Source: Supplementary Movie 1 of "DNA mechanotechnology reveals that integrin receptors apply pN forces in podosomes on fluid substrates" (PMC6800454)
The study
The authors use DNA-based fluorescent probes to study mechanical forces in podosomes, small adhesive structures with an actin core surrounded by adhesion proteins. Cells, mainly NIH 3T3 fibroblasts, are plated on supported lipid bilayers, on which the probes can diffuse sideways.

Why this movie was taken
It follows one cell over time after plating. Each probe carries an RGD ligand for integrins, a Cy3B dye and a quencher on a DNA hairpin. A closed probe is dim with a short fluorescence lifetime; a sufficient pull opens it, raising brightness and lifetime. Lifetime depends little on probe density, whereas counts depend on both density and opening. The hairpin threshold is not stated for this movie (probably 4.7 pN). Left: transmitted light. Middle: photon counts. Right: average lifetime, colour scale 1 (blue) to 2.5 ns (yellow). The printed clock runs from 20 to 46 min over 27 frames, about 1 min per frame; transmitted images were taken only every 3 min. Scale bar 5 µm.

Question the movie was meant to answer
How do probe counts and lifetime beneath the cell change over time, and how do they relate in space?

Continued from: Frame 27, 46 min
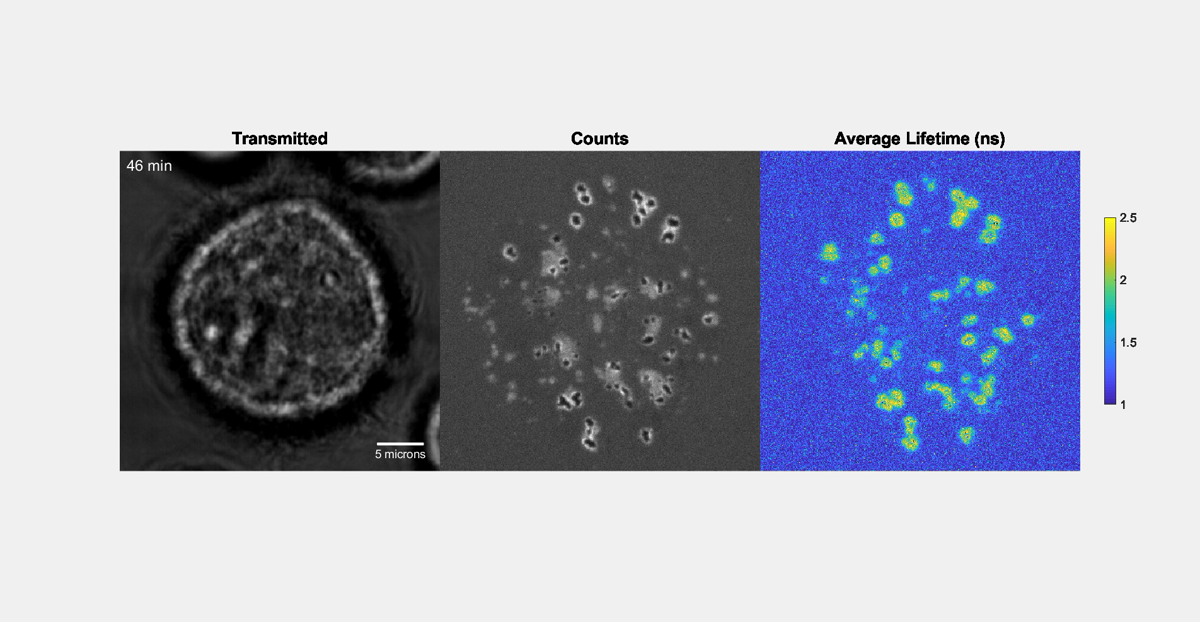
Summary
The fibroblast gathers mobile RGD probes through integrins, then pulls on only some of those clusters. At 20 min it had many small clusters but no detectable hairpin opening. After a brief, weak attempt at 22 min, one site began pulling lastingly at 23 min and several by 26 min, when strong sites acquired dark, probe-depleted centres with bright rims. In podosomes studied elsewhere, an actin core pushes down while the linked integrin ring is pulled up; this probably happens here, although actin was not labelled. Some sites gained several dark centres by 29 min, pulling sites reached about 17 by 32 min, and recruitment then spread toward the edge by 35–41 min while some sites moved outward. The adhesive contact meanwhile spread from about 15 to 26 µm across by 35 min, passing the rounded body, which stayed near 22 µm. Force was reversible: the outer half of the upper-left site closed by 37 min while pulling continued farther inward. Total pulling area levelled off from about 42 min. By 46 min, inner adhesions had become low-lifetime ligand patches with small pulling centres around them, while peripheral rings stayed strong.

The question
Counts rise first as scattered clusters (20 min) while lifetime stays near 1.2 ns. Lifetime then rises locally, lastingly from 23 min, at a growing subset of these, often exceeding 2 ns. In space, long lifetime coincides with dark centres and their rims (26, 35 and 41 min), not with abundance alone: marginal clusters and refilled patches are bright but low-lifetime (46 min). The movie answers clearly, for this one cell, that gathering and opening are separable. It answers only partly how force is arranged within a ring, because blur and few photons in dark centres limit that reading, and lifetime gives neither force direction nor magnitude.

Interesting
First, at most sites that could be followed from the start, force was detected one to three minutes before the centre fell below the bilayer's counts; at two, including the upper-left site, they appeared together. Pulling may begin before a core is large enough to displace ligand. I am fairly sure of the order, less of its meaning, since small depletions would be unresolved; faster imaging with labelled actin and talin, with and without Arp2/3 inhibition, would test it.

Second, ligand patches outlast force in several inner adhesions, with about twice the bilayer's counts at near-baseline lifetime. Integrins may stay bound after their actin link is lost. I am fairly sure of the pattern, less of the cause; actin imaging would show whether cores disappear first, and photobleaching recovery whether the probes remain bound or exchange.

Third, the contact spreads while the body stays round: sites at opposite edges move outward, some lie 2–3 µm beyond the body's rim, and a faint fringed margin appears there, clearly by 35 min. A thin basal margin may carry or seed podosomes. Confidence is good for the spreading, moderate for the margin's structure and for site positions, which depend on panel registration; a membrane label with single-core tracking would separate translocation from new assembly.

